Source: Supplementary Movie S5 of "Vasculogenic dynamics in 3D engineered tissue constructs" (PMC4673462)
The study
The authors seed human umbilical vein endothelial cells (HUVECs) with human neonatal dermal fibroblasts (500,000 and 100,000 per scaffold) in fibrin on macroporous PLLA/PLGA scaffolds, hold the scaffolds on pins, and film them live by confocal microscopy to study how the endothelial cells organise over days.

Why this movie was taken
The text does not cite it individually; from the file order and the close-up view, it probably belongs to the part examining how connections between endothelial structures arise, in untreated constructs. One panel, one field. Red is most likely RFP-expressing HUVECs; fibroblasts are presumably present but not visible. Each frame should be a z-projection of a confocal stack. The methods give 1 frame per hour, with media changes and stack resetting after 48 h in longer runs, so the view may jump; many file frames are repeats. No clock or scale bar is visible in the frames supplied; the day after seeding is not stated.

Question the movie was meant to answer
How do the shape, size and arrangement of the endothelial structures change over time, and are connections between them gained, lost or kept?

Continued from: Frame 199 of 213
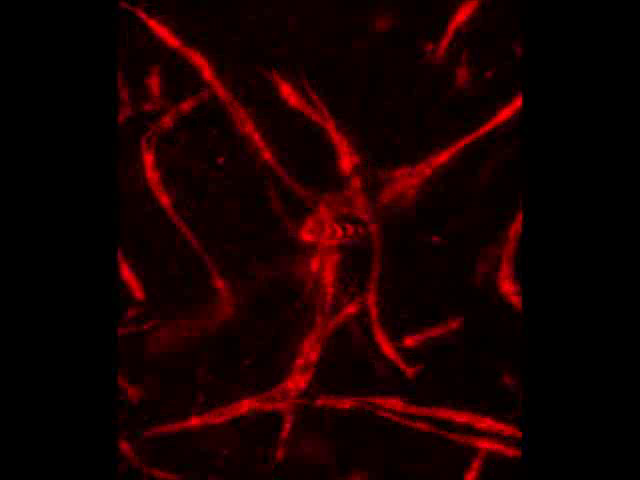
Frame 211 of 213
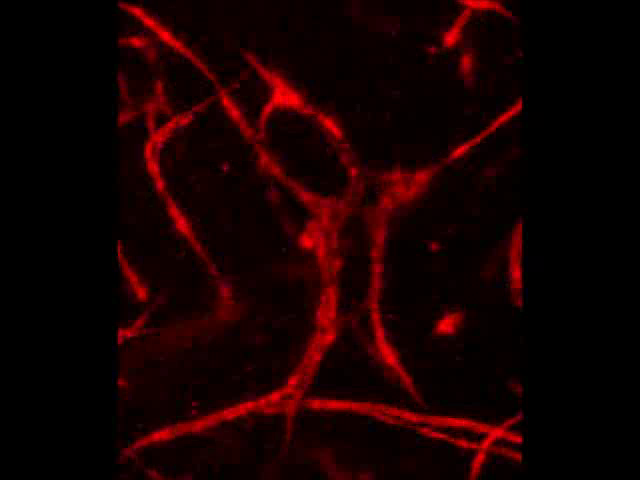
The network closes one new mesh and opens another, trading the flank sprout's bridge for one from the upper sprout. The upper sprout's bulged arm broadens, then quickly puts out a side process that curves to the corner cord and appears to meet it, while the sprout's root dims, so cell mass is probably moving outward. Meanwhile the flank sprout's thick bridge to the main sprout thins to a thread, parts and withdraws, so thickening did not make that link durable.

The flank sprout's base separates from the upper sprout's root and becomes continuous with the flank cell, while its tip lengthens toward the remote strand without clearly touching. The remote strand rejoins the foot, and the free spindle rounds up. The long strand's thread again runs on past the corner cord, which favours a crossing at another depth over a junction. The former body is now mostly cord, with its compact part reduced to roughly a tenth to a sixth of its starting area, and it keeps its axis to the foot.

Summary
HUVECs in this fibrin construct behave as a cohesive but mobile population. They protrude, probably pull on fibrin and one another, and move cell material along the links that form; the unseen fibroblasts presumably support them. The file holds 71 different images, each held for three frames, so at the stated hourly rate it spans about 70 h; times here are frame numbers. At frame 1 a broad, cobblestone-like body, probably the cluster stage known for this cell pair [PMC4709933], is joined by a neck to a looser group. By 28 it has sprouted below, and by 37 a thickened bridge joins its corner to a neighbour while the neck fades. The remote strand joins, breaks (40–43) and rejoins (61). Spindle cells leave, touch other cords and sometimes depart again (52–79, 121–199). The body shrinks from the start, so that its packed cells give way to a branched cord hub by 166. Late on, the flank sprout's bridge forms (193–199) and is lost, while the upper sprout arches to the corner cord (211). The main axis persists throughout.

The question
The movie answers this partly. Shape changes clearly: the compact body covers about four fifths of its first area at 46, half or less by 73–85, a third or less by 118 and a fifth or less by 166, ending mostly as cords. Part of this could be cells leaving the imaged depth. Connections are gained, lost and kept. The corner cord (from 37) and the main sprout to its foot (clear by 61) last to the end, but neither is static: the sprout's link nearly parts at 106 and the cord's at 109, and both refill. The original neck fades and frays by about 46, yet dim, deeper strands still lead from the body to that side until about 199, so its loss is uncertain. The flank cell's cross-strand comes and goes (49–199), and the remote strand repeatedly detaches and rejoins. Side links therefore turn over around a stable axis. A projection without junction or lumen markers cannot prove fusion, separation or perfusable vessels, and one field gives no general rates.

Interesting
First, thin threads often thicken into strands, yet thickening does not predict survival: the corner bridge lasted, but the flank sprout's bridge parted (193–211). The lasting links also thinned, then recovered (103–118), so durability may depend on cells refilling a strained link. Modelled endothelial networks also make and break links along strained matrix, although that study notes no such restructuring in earlier HUVEC cultures [PMC4133044]; this movie suggests HUVECs can do it in fibrin. I am confident of the sequence but not the cause. Live VE-cadherin imaging, fibrin strain mapping and laser cutting could test it.

Second, a spindle cell left the main sprout, touched the flank sprout, docked on the main sprout again, then crossed to the other side (121–199). Single cells might sample and exchange between structures, using cords as tracks. I am moderately sure it is one cell. Sparse mosaic labelling and shorter intervals would confirm identity, and full stacks would separate contact from passing at another depth.

Third, the body loses most of its compact area before 118, while sprouts lengthen and cells detach, and another movie of the study also shows compact bodies giving way to cords. It may be a reservoir feeding them, though death, compaction or movement in depth could also shrink it. My confidence is moderate. Nuclear tracking, photoconversion and a death reporter would distinguish these.

